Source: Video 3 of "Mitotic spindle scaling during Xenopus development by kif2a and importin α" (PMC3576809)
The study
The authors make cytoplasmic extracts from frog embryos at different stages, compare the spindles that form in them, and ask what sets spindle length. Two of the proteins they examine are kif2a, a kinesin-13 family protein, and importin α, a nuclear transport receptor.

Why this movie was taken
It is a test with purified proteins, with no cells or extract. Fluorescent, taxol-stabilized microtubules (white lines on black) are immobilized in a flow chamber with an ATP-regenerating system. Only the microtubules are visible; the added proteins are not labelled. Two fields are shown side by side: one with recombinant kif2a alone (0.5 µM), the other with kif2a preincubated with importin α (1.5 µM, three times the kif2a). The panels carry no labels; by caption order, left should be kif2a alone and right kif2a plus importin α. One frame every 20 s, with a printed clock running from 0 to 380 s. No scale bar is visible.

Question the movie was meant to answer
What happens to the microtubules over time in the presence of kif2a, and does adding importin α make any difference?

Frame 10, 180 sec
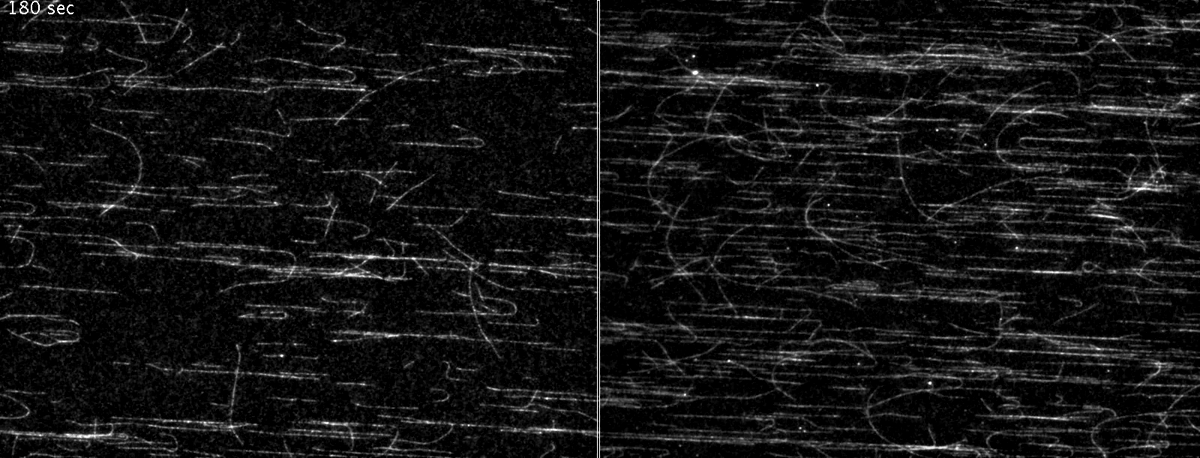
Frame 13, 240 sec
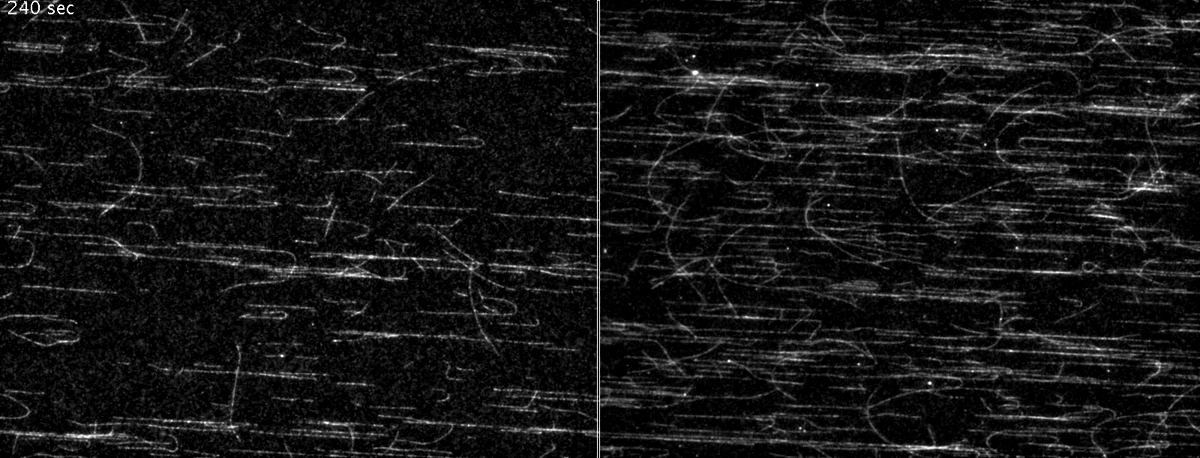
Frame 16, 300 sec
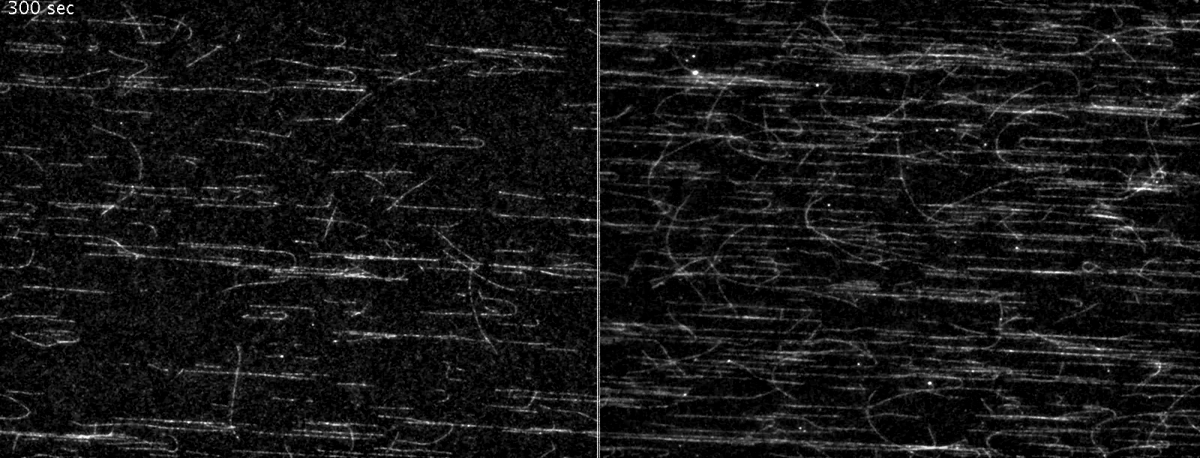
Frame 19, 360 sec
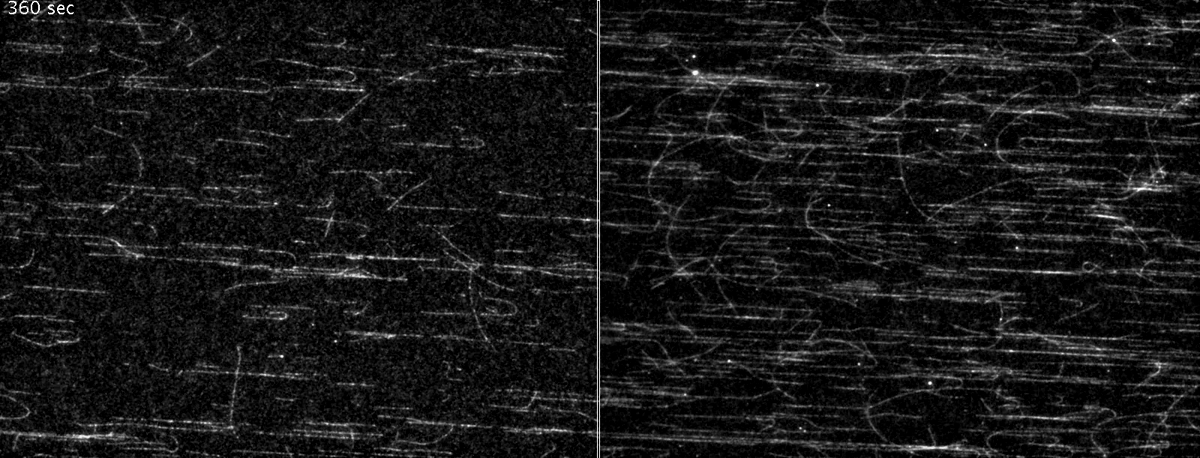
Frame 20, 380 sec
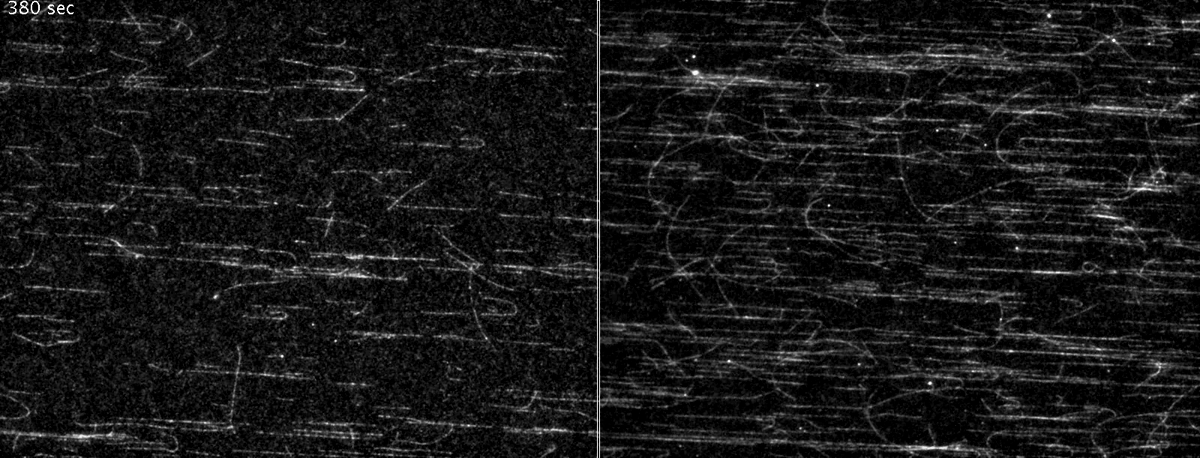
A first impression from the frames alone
Shrinking ends appear to stop at microtubule crossings, leaving V-shaped remnants. Seen in frames: the arc's lower tip first extends below its crossing with an aligned microtubule. It retreats to the crossing by about 140-160 s, then stays there through 380 s. The aligned microtubule loses the arm beyond the same crossing from about 240 s, so both survivors end at or near the contact as a V. Below and to the right, an oblique microtubule and an aligned one also end together near their crossing late in the movie. Established: kinesin-13s must bend terminal protofilaments outward to release tubulin. Inference: the overlying microtubule, a shared anchor or a local pin may block that bending or hold the end. If so, network geometry could create kif2a-resistant ends. The notes attribute slow ends to taxol and general surface hold, not to crossings. A short hooked filament crossing the central bundle is still lost, so protection is not universal.

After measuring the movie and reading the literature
Crossings do not reliably stop shrinking microtubule ends
Two shrinking microtubules do end together as a "V", but the main end had paused well short of the crossing, and at 7 of 12 crossings with enough time left the filament was lost on the far side too, so crossings are not general barriers.

Some things could not be tested: filament polarity, surface attachment, and the true position of an end within about 5 pixels of a crossing, where the other filament hides it. Why some ends are slow therefore stays open. What can be asked is whether crossings stop shrinking ends in this one field.

The V is real in the last frames, but its history is not the one first described. The arc broke near its tip at about 60-80 s; the new end sat about 10 px short of the crossing until about 220 s, then moved on and reached the unresolvable zone by about 320 s. Its long pause was away from the crossing. The aligned microtubule broke 10-11 px beyond the crossing and its end receded steadily towards it while the far fragment survived. The second example is two ends that were close from the start and barely moved.

The first reader's proposed test was run with windows 6-10 px either side of each crossing, outside the overlap. Of 12 encounters with at least 80 s left, 7 lost the far side as well; among ordinary positions on the same set of filaments about one in five did. One of the seven is doubtful (6 of 11 without it), breaks beyond the crossing can count as passes, and restricting to crossings with no other nearby leaves 3 of 7. The sample supports "not a general barrier", not "faster at crossings". Five of 12, including both arms of the V, did not pass.

Ends did not collect at crossings: 11 of 54 moving ends against 13 by chance, and 12 of 97 long stalls against 19. One measurement favours the first reader: ends look slower within about 5 px of a crossing (0.80 against 1.36 px/min). Overlap alone produces more slowing than that in simulations. They also show that a stop 8 px out would have been noticed, but a block at under 4.5 px would not. In the bundle, an aligned row can be seen shrinking past its crossing with a hooked filament by about 160 s.

Slow ends need no crossing: rates vary several-fold, and KIF2A favours one end of stabilized microtubules (PMC10450741), though some gaps here are symmetric. A kinesin-13 can bridge microtubules (PMC3755979), so an occasional local effect stays possible.

The source paper's text and the Figure 4 panels do not address crossings. Two-colour crossed filaments with marked polarity would settle it.

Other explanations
A. Every crossing blocks protofilament peeling. For: the V, the short-range slowing. Against: 7 of 12 adequately timed encounters passed, no excess of ends or stalls at crossings. About 2%.
B. A minority of contacts (shared anchor, or kif2a bridging two lattices) slow ends within about 5 px. For: 5 of 12 not passed; a related kinesin-13 can bridge microtubules (PMC3755979). Against: 79-82% of ordinary positions were also not passed, so 5 of 12 is no excess. One of the five is not a continuing contact: the partner of filament I was lost. Not resolvable here. About 10%.
C. Slow ends are plus ends, since KIF2A shrinks one end faster (PMC10450741). For: some gaps retreat unequally (7 and 3, 6 and 2, 7 and 0 px). Against: others are near-symmetric (5 and 4, 2 and 2, 3 and 2), polarity is unmarked, and protein and lattice differ. A possible contributor within the best explanation, about 50% that it matters.
D. Bleaching, drift or splicing makes the V. Against: drift corrected; remaining lattice kept its signal (58 to 76 and 83 to 91) while lost arms fell to background. About 2%.

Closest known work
Nearest: PMC10450741 (opened, passages). Same: KIF2A on glass-immobilized stabilized microtubules, one end shrinking much faster. Differs: GMPCPP lattice, tagged protein at 20-250 nM; no crossing result in the passages read.
PMC3755979 (opened, passages). Same: a kinesin-13 (fly KLP10A) on immobilized taxol microtubules; it cross-links and bundles microtubules, and losing that site does not harm depolymerization. Differs: no stalling at crossings in the passages read.
PMC5090061 (opened, no match for crossing or bundling): MCAK end recognition. PMC3521757 (opened, passages): spastin and katanin binding; no crossover protection found.
Left as new: nothing demonstrated. Eight searches found no report of kinesin-13 stalling at crossings (30 among them), but the effect itself is not shown.

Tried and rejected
- First-pass end statistics mixed in static dim patches; replaced by a check.
- Slowing close to crossings (p=0.018 and 0.005) rejected as evidence because freely passing simulated ends show more.
- One simulation printed nothing, probably a time-out; rerun in a check.
- My earlier draft used filament H at its crossing with I as a direct example of passage; withdrawn, because the segment beyond that crossing was dim from the start and kept its signal (43 to 37). The automatic test still counts that encounter (H 31) as a pass; without it the count is 6 of 11.
- The hook leaving the thick bundle is a break at or near the crossing, lost on both sides, rather than a clear passing end.
- Limits: hand-made crossing list, one field, overlapping control positions, side-by-side contacts untested.

